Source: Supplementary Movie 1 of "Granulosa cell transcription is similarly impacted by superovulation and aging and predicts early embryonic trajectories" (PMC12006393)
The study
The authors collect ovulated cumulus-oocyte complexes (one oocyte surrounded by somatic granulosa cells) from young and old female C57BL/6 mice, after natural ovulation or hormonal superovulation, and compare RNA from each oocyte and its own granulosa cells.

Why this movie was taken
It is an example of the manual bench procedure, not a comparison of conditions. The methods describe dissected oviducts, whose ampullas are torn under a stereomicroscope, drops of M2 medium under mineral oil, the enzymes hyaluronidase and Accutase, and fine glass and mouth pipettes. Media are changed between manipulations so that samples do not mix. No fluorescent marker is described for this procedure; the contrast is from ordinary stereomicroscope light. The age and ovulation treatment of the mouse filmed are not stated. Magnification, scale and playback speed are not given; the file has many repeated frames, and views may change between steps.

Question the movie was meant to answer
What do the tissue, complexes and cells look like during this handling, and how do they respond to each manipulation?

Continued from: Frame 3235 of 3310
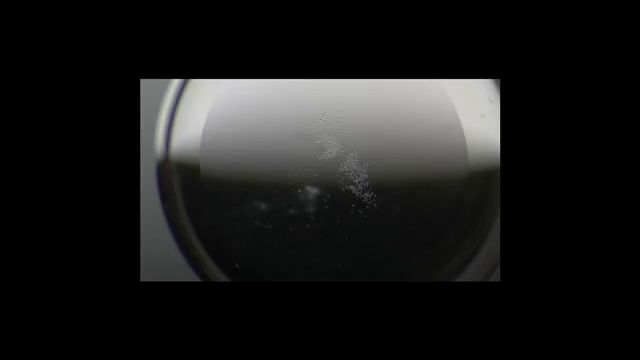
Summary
After ovulation, expanded cumulus forms when granulosa cells spread through a cross-linked hyaluronan gel around each oocyte, and oviductal cilia carry these complexes to the ampulla. Here, two oviducts (frame 1) had thin-walled pouches, most likely distended ampullas. Each was stretched and torn by an instrument (about 361-379 and 1249-1285), extruded a cohesive lobe, and had it wiped onto the dish (about 775-805 and 1900-1927), so this female probably ovulated. A clump seen later comprised about eight rounded units, probably fused complexes (about 2167). A pipette gripped a marginal unit and pulled three times (about 2251-2269, 2509-2527, 2767-2803). Each pull stretched the clump and drew out a strand that broke, after which the rest recoiled. After each pull the dish slid to another drop, where a compact body, unit-sized in the first two, was released with loose cells and matrix (2353, 2633, 2871). After a cut, a drop held well-separated small cells and one much larger body, probably the oocyte (2955). It was drawn to a pipette and gone by 3217, while the cells stayed settled (3235). The cut prevents following one complex from delivery to dissociation.

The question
Largely answered for mechanical handling. The movie shows the tissue, complexes and cells well at low magnification: torn ampullas yield coherent gel masses (813, 1926, 2003), fused complexes yield viscoelastically and are probably removed one at a time (2269, 2521, 2797), and single cells remain after the large body leaves (2955-3235). The enzymatic response isn't shown: no addition of hyaluronidase or Accutase is identifiable, and complete dispersal is seen only as an endpoint after a cut. Oocyte identity is inferred from size (at least four bead widths), shading like that of the cells, and selective removal; no zona or polar body is resolved. Viability, meiotic stage, age and ovulation treatment can't be read.

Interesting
First, neighbouring complexes are joined strongly enough that pulling one stretches the whole clump into a strand (2263, 2521, 2797). Granulosa cells and matrix from neighbours could therefore travel with a removed complex, blurring which cells belong to which oocyte. I am fairly sure of the joining, unsure of the mixing. Labelling complexes with different dyes before contact, and staining hyaluronan, would test it.

Second, grains lay outside still-compact units (2423-2654) and each delivery left loose cells behind (2353, 2633, 2871), suggesting that outer granulosa cells detach before the inner layers nearest the oocyte. Early handling could therefore bias RNA toward inner cells. I am moderately sure of the pattern; shear or enzyme could cause it. Time-lapse of single complexes with and without hyaluronidase, plus RNA from sequential fractions, would separate these.

Third, ampullary contents began to emerge after tearing with no tool touching the tissue (about 445-541 and 1369-1387); later growth came with forceps on the tissue. The first phase could reflect elastic wall recoil, gel swelling or smooth muscle contraction. I am fairly sure of the emergence, unsure of the cause. Tearing ampullas in calcium-free medium or with a muscle relaxant, while measuring extrusion speed, would help decide.

